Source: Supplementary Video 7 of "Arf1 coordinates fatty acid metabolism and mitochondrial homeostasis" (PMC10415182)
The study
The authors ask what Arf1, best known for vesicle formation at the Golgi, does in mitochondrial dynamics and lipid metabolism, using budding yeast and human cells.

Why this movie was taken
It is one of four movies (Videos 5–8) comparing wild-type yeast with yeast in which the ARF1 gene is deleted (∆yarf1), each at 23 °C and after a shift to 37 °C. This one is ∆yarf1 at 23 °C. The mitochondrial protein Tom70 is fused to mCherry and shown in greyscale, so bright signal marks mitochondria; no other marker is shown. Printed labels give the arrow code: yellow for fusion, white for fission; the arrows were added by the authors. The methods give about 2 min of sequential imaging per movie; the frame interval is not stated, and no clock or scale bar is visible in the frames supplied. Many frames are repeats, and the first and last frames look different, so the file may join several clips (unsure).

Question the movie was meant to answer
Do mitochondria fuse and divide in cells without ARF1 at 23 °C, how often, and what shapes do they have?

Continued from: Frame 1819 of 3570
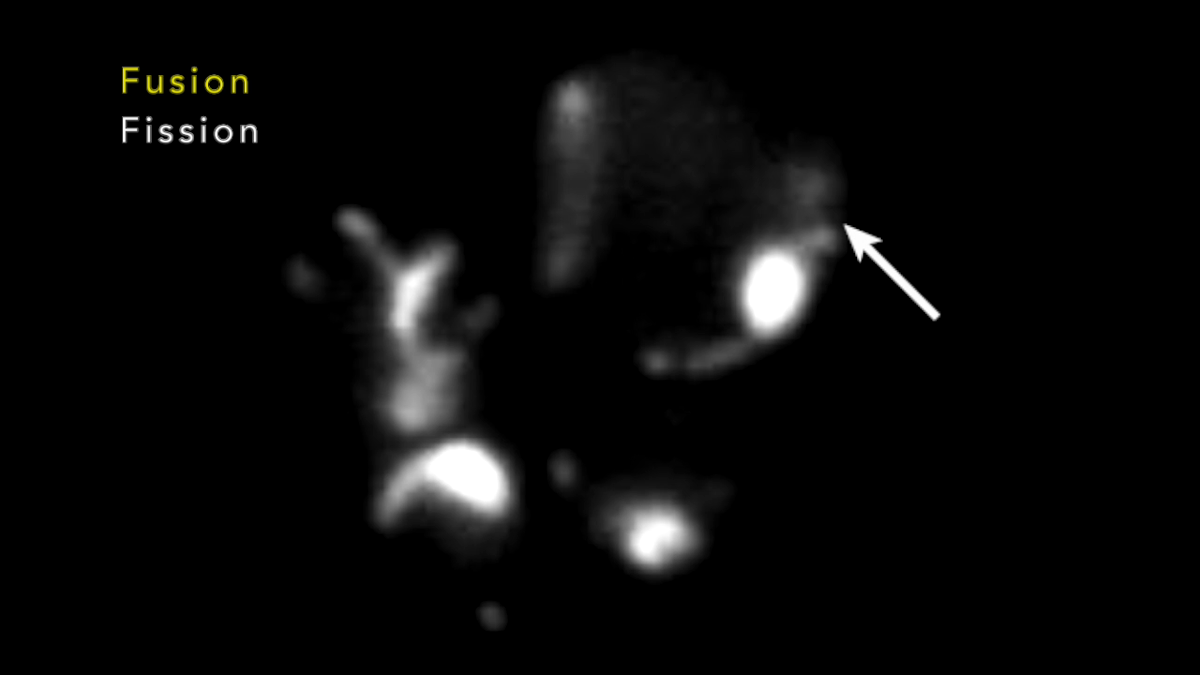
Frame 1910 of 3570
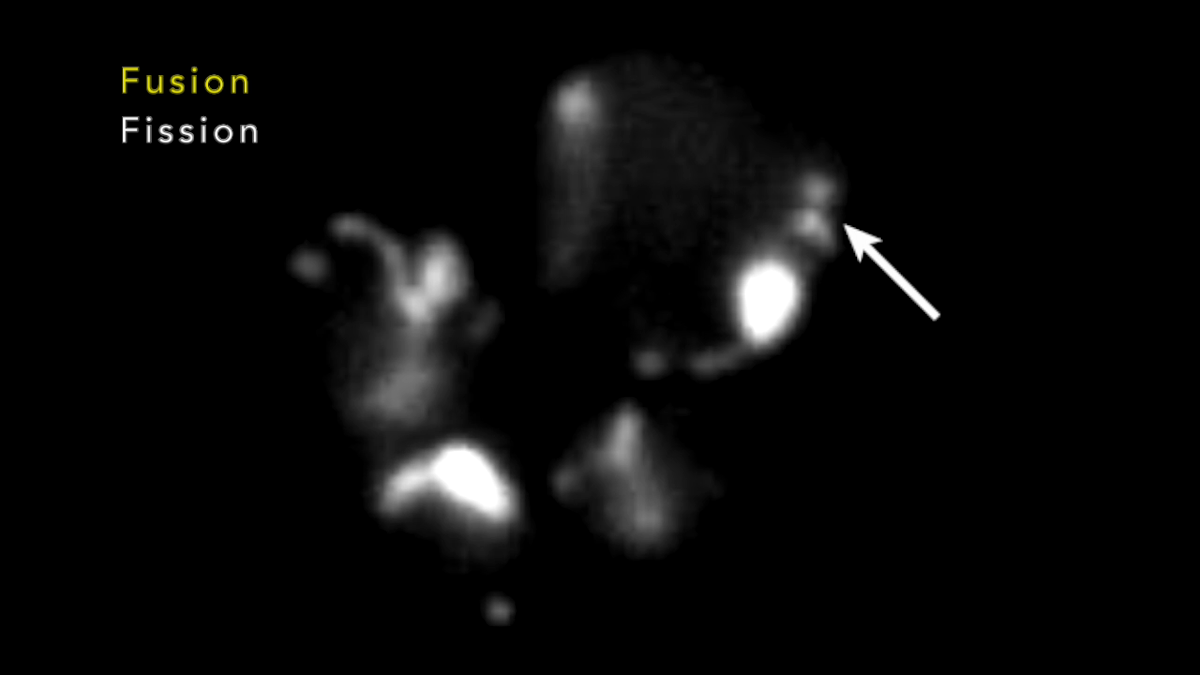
Mitochondria without Arf1 can open up a compact mass: in the cell below the large one, the bright body loses its sharp core, spreads into a diffuse patch that meets a small piece at the cell's edge, then sends a rod-like extension toward the opposite side of the cell. Actin-driven pulling of packed tubules probably contributes, although the early dimming could also be the mass turning or leaving focus. Compactness is thus not always a fixed state, even though the large cell's globular body and the neighbouring crescent keep their shapes.

The globular body's tail and the small bead beyond its tip, which began this recording apart, nearly run together at times and end with a gap between them. Such repeated approach is better explained by two mitochondria nudging each other, or by focus, than by a clean Dnm1-type cut, and no arrow marks it. At the marked fission, the two pieces now lie as nearly touching beads, so that separation is less clean than I described.

In the branched network, the fork widens and one arm curls along the cortex, while the isolated body remains separate.

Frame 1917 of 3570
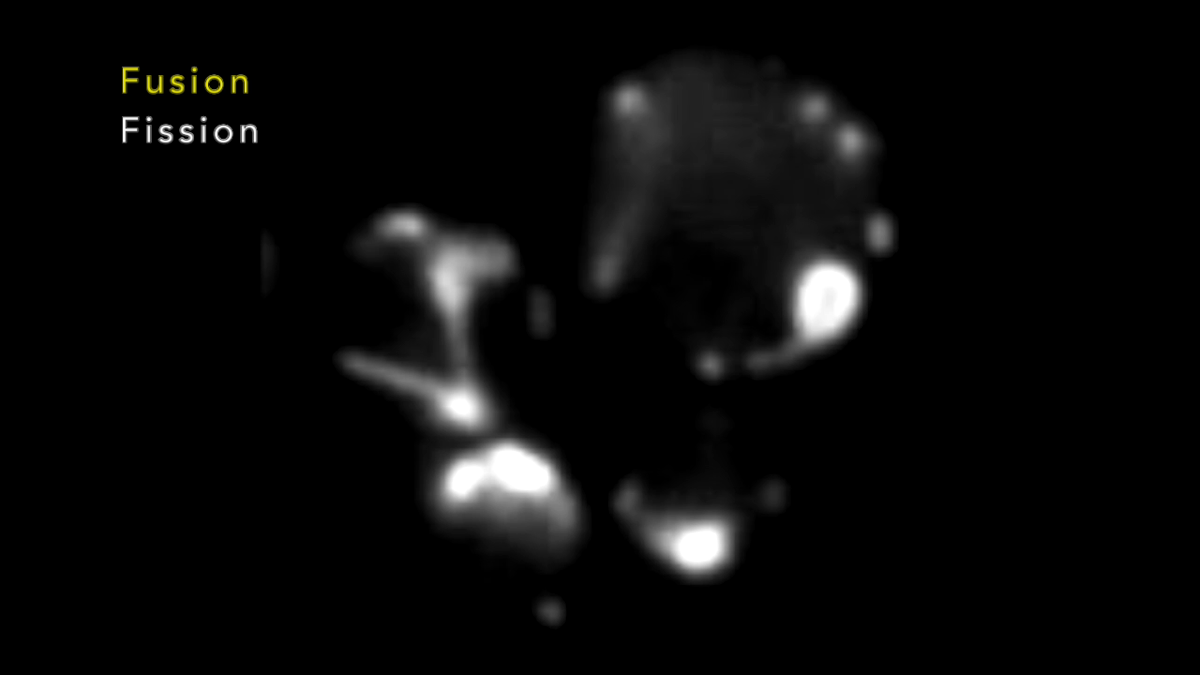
The mitochondria have not reassembled: the second recording has almost certainly jumped back to its start, because every cell shifts together within a few frames and all the earlier shapes return at once. The marked fissions should therefore not be counted again.

Comparing end with start, the branched-network cell began with a slender tubule attached to a bright junction and ended with a diffuse mass and no clear tubule. The small isolated body at the end is the one the tubule joined and then left, probably through Dnm1, so it is not proof that the tubule was cut into pieces. The large cell's three peripheral spots became two nearly touching beads, a less decisive change, and the bead beside the globular body's tail is separate at both ends. The cell below replaced its compact, flat-based mass with a dim, elongated spread, so mitochondria without Arf1 can unpack a mass, although lost focus may add to the dimming.

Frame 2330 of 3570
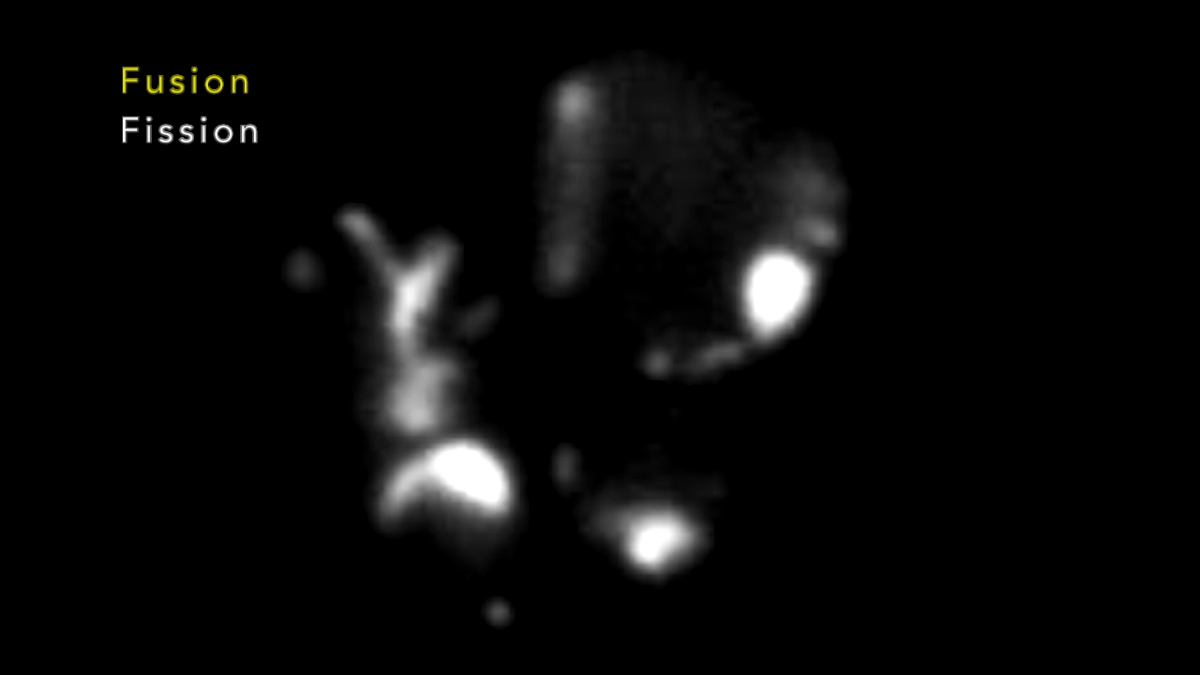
Mitochondria without Arf1 can join and then divide along the same stretch of cortex, as the large cell now shows. This is still the replay, but the authors now place a fusion arrow where the peripheral spots become one short rod. That settles my earlier choice between fusion and a tubule coming into focus in favour of fusion, at least on their reading. Fzo1 and Mgm1 probably join the pieces, although Tom70 still cannot show that their contents mix.

The rod brightens, bends until it touches the globular body, then separates into two beads at the fission site marked in the first run, the lower one still resting against that body. The upper piece blurs into a diffuse patch, so drift out of focus may contribute. The union was therefore short-lived: it spans just under half of the recording, about a minute if the whole lasts the stated 2 min, which is consistent with fusion countered by Dnm1.

In the branched network, the slender tubule again curls, links briefly with the small faint body, parts from it and shortens, while the globular body stays compact; neither adds a new event.

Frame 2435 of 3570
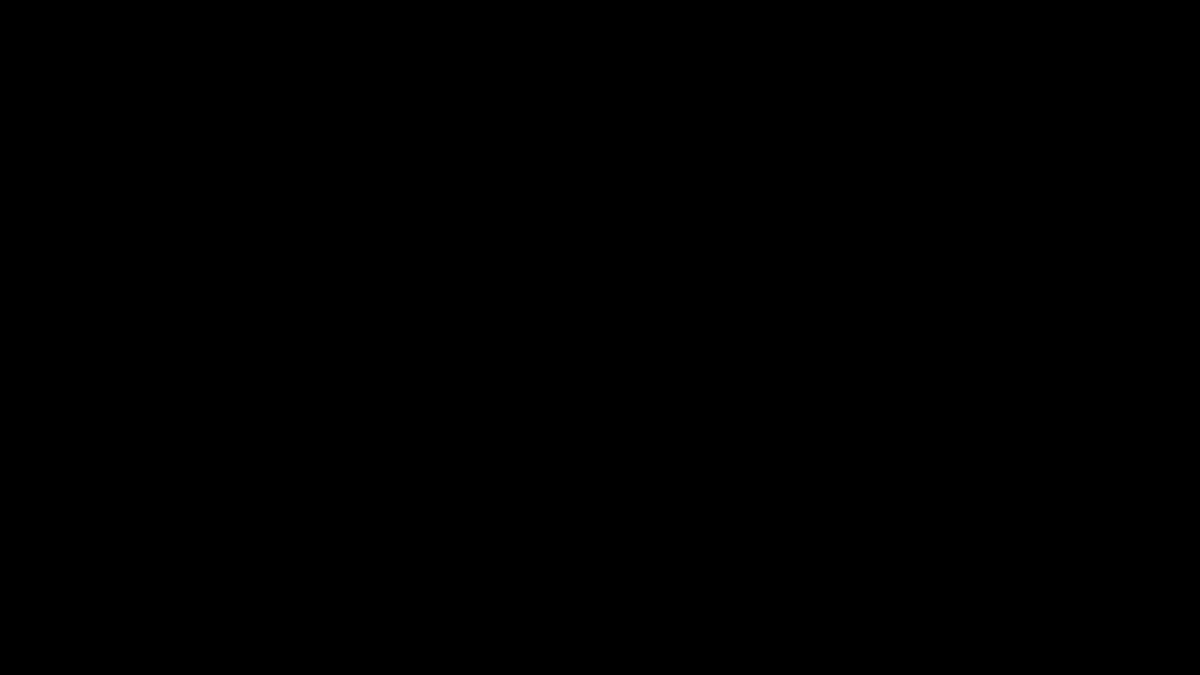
The compact mass in the cell below the large one opens up again, and this replay shows it reaching a partner. As the mass loses its bright core and spreads, a small piece at the cell's edge becomes continuous with it, and the mass draws into a bent, rod-like form with the piece attached near its advancing end. The link does not clearly hold: in the last images the piece is again a dim bead beside the rod, joined only by haze. The same piece had blurred against the mass earlier too. Contact is therefore certain only in outline; Fzo1- and Mgm1-type fusion is possible, but no arrow marks it, and blurred overlap could look the same.

In the large cell, the tail of the globular body again runs close to its bead, then a gap reopens, so that pair makes and loses contact rather than being cut once. The branched-network cell's isolated body brightens and dims, probably moving through focus, but stays separate. The crescent and globular body remain compact.

The fade to black ends the recording, not the mitochondrial activity.

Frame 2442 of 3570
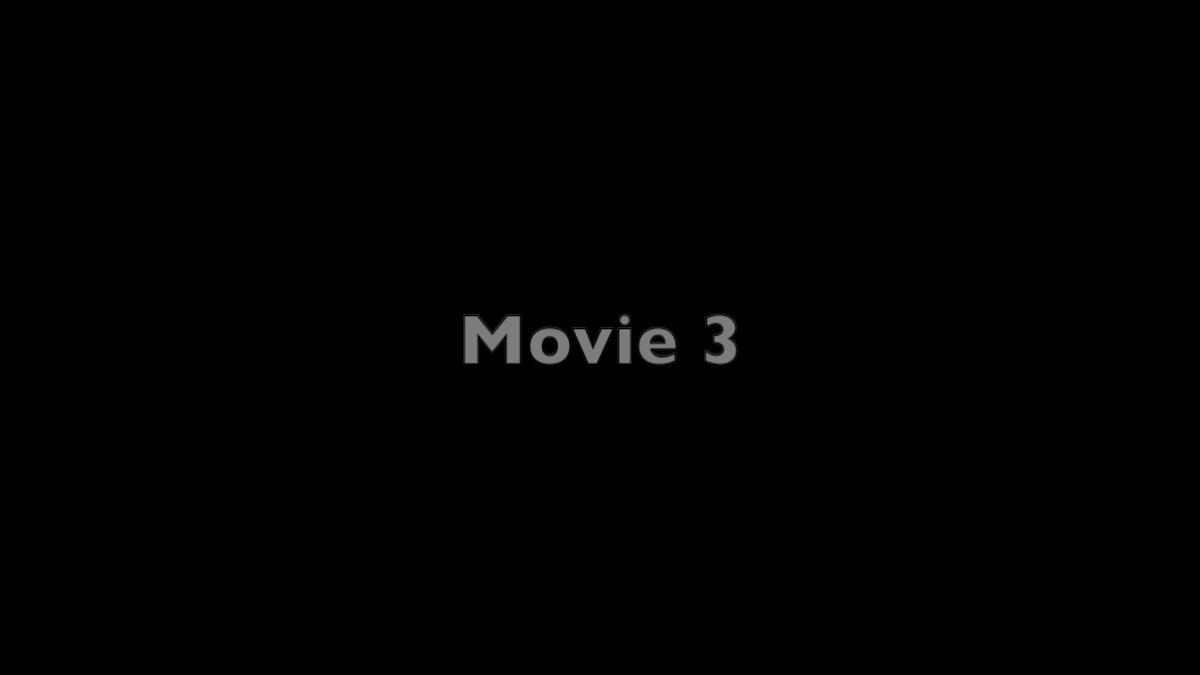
No cells or mitochondria are in view in this interval; a title card, "Movie 3", introduces a third recording, so the mitochondria lacking Arf1 show nothing new.

The two recordings so far answer the first part of the question: at 23 °C, cells without ARF1 show marked fusions in both and marked fissions in the second, so neither Fzo1- and Mgm1-type joining nor Dnm1-type division appears to depend strictly on Arf1. Rates remain open, because the clips cover few cells, were probably chosen to show events, and have no wild-type comparison here.

The third recording, presumably of other cells of the same strain, can test whether division and joining again occur in thin tubules, and whether compact masses recur and ever open up. Its shapes should be read afresh, and any replay kept out of the count.

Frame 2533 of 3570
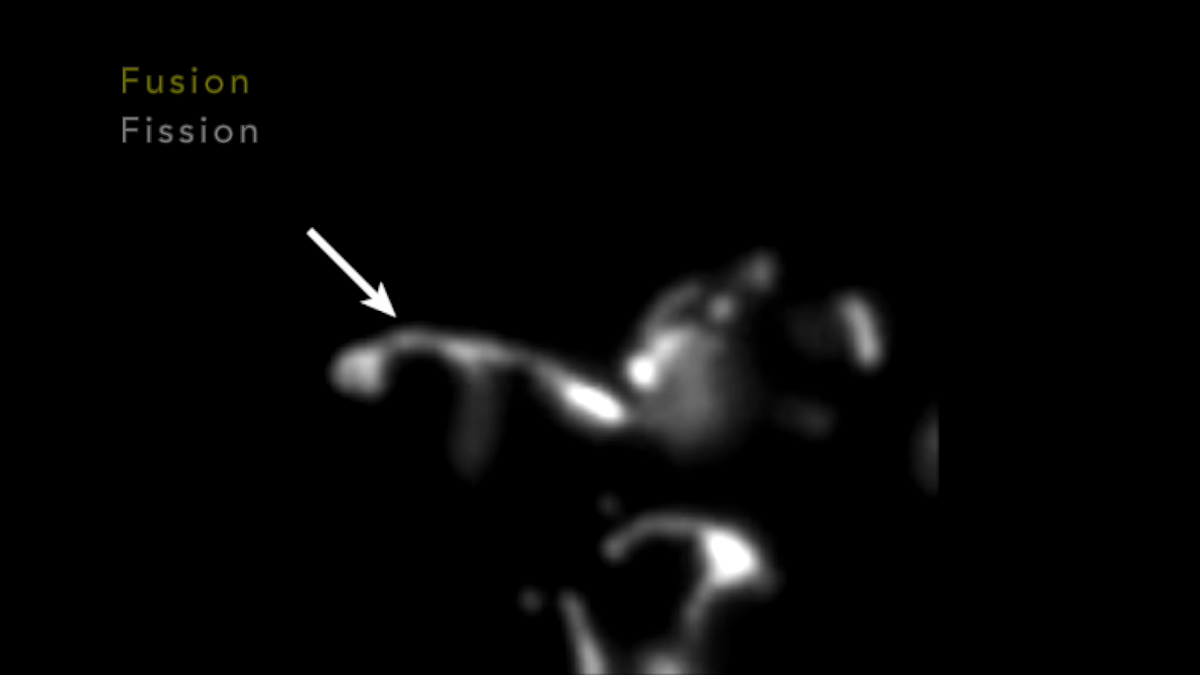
The third recording opens on other cells, presumably of the same ARF1-deleted strain, and catches a tubule before its marked division. One cell has a long, slender mitochondrion with a knob at one end, a bright swelling at the other and a dim side branch, probably running out of focus. The white arrow points to the narrow stretch beside the knob, which is still continuous. If it breaks there, the division can be watched from an intact start; Dnm1 would be the likely cutter, as it typically assembles around constricted tubules.

The swelling almost meets a neighbouring mass in which a sharp bright body sits on a diffuse haze, perhaps mitochondria above or below focus. Whether the two belong to one cell, or to a mother and bud, is unclear without cell outlines. Below, a compact mass gives rise to two thin arms around a dark interior, probably vacuole. Compact masses thus recur in a third set of cells without Arf1, here joined to ordinary-looking tubules.

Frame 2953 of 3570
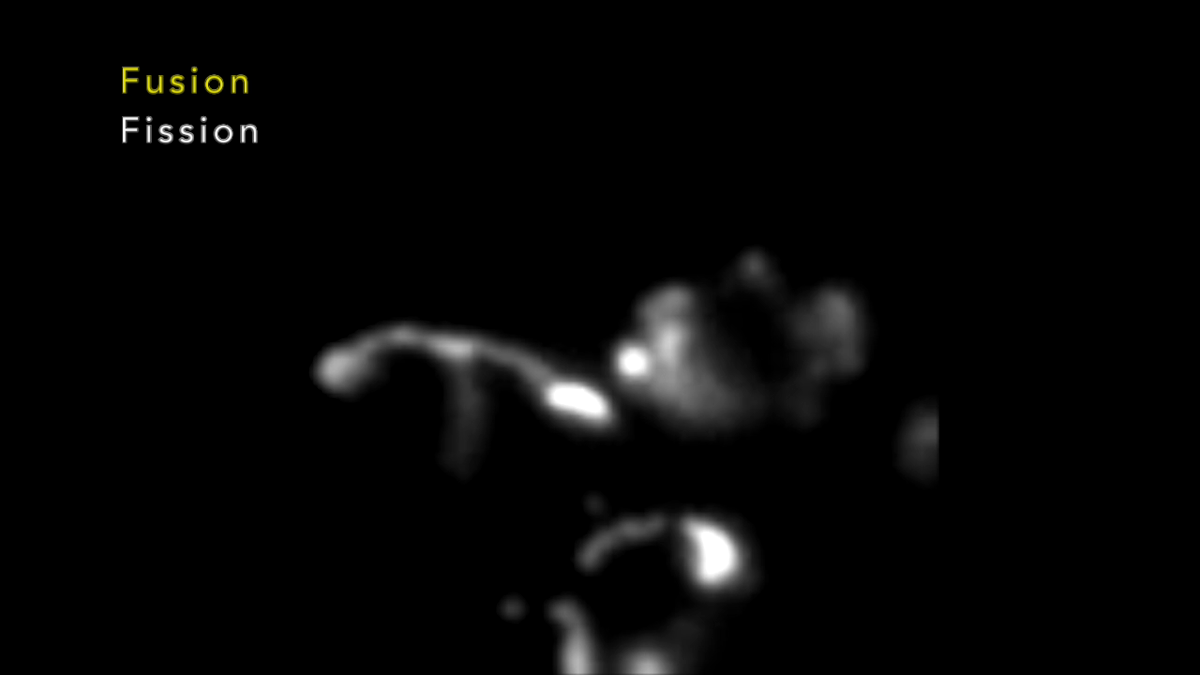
Without Arf1, a mitochondrion can divide and then rejoin at almost the same spot. In the long tubule, intact at the start, the knob first pushes out a short prong while still attached. The neck beside it then thins and breaks at the fission arrow, leaving a two-pointed knob with one point facing the gap. The ends stay close for about a quarter of the recording, roughly half a minute if the whole lasts the stated 2 min. They then become continuous where the authors mark a fusion, and the link lasts as the prong withdraws and the knob rounds up. Dnm1 probably made the cut, and Fzo1 and Mgm1 probably resealed it. Since the knob changed shape before the break, that change is not evidence of release, and weak signal in the gap means a thin bridge could have persisted.

In the cell below, the upper arm thins and then separates from the compact mass, while the lower arm fades, perhaps out of focus. The upper gap could be another division, but no arrow marks it. The mass itself stays compact. The neighbour's bright body stretches, curls and ends as a round bead, probably a mobile tubule turning through focus, and never clearly joins the long tubule's swelling.

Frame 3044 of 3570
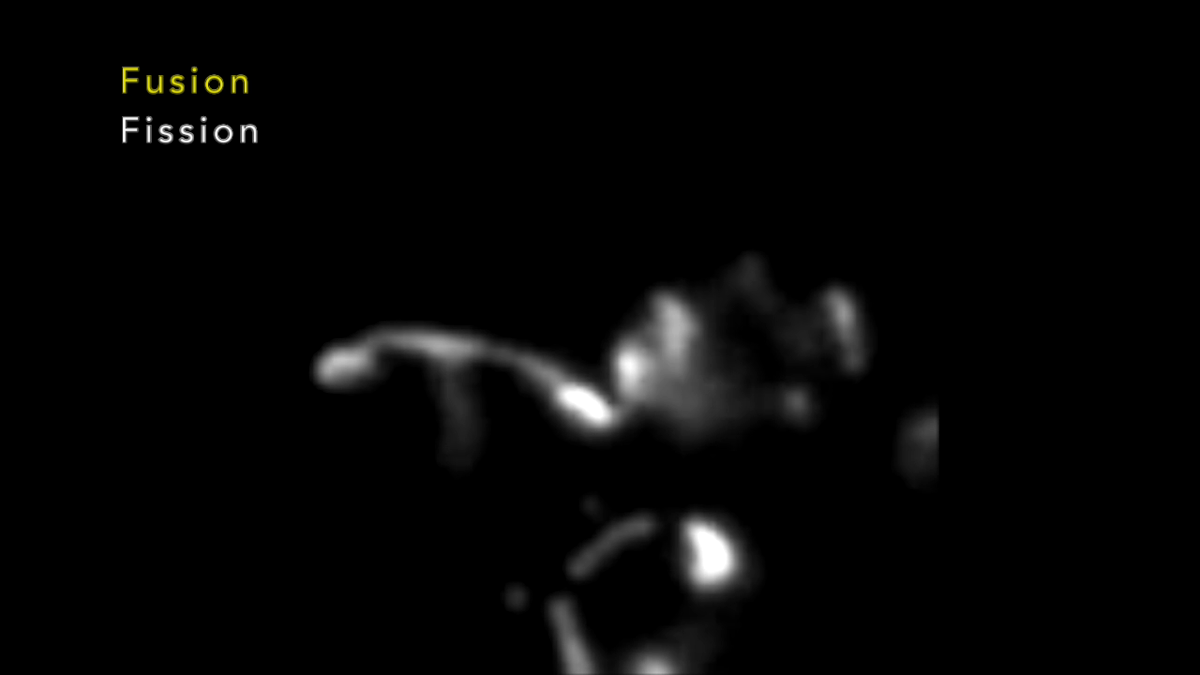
The long tubule and the neighbouring mitochondrion are now making a tentative contact. The neighbour's round bead stretches into a short rod aimed at the tubule's bright swelling, and by the end a faint hooked extension from the swelling reaches its base. This could be tethering or the start of an Fzo1-type fusion, but no arrow marks it. The bridge is dim and appears only late, so blurred overlap fits equally well. If the two lie in separate cells, only overlap is possible.

The rejoined knob flattens and bends but stays attached, which strengthens the case that the marked fusion was a stable reconnection. Beside the bead, a sharper rod emerges from the haze and then softens, while a faint tail along the lower edge resolves into a small spot, probably tubules moving through focus.

In the cell below, the upper arm straightens yet remains apart from the compact mass, so that gap persists. The mass barely changes, so remodelling without Arf1 again occurs mainly in the thinner mitochondria.

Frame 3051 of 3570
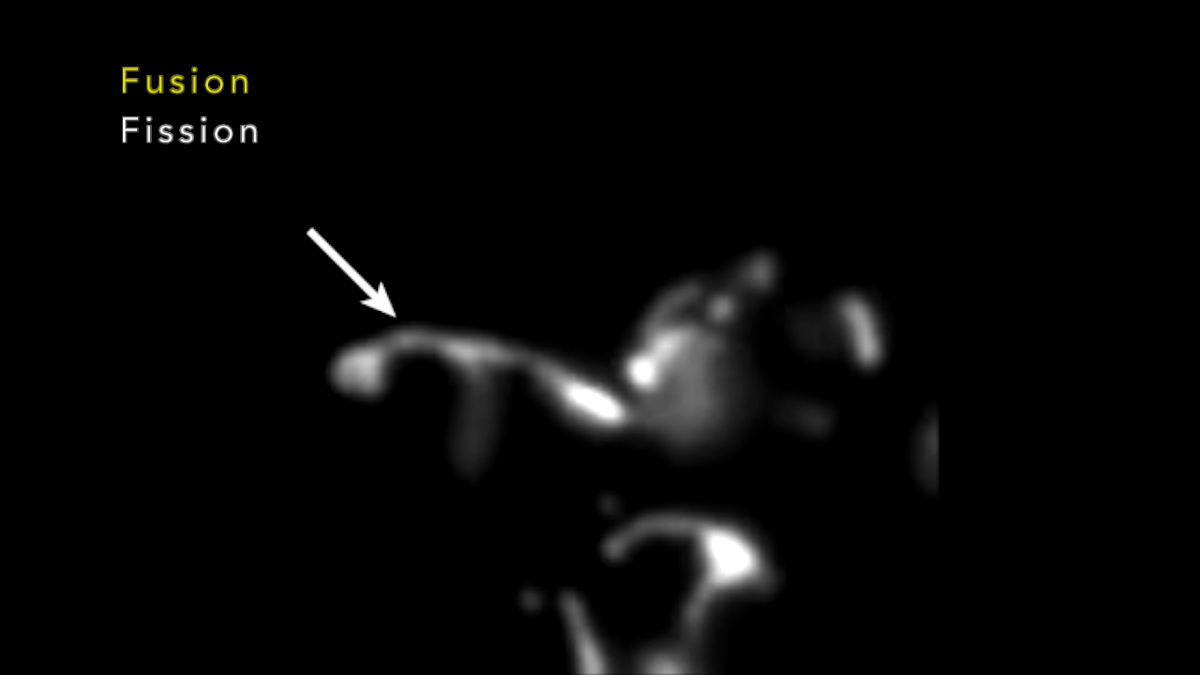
The mitochondria have not rejoined here; the third recording has almost certainly restarted, because every cell changes together within about two frames and the opening arrangement returns, fission arrow included. Nothing should be added to the event count.

Comparing end with start, the long tubule keeps its knob, swelling and dim side branch in both, so its marked division and fusion left the overall connections unchanged. A snapshot at each end would have missed that cycle, probably Dnm1 cutting and Fzo1 and Mgm1 resealing. The cell below did change over the whole run: its compact mass starts angular, with two attached arms, and ends smooth-edged, with the upper arm apart and the lower one no longer visible. The mass's bright core therefore persists without Arf1, but its connections do not, unless the arms lost focus.

The haze already meets the swelling's tip at the start, which weakens the case that the late contact was new.

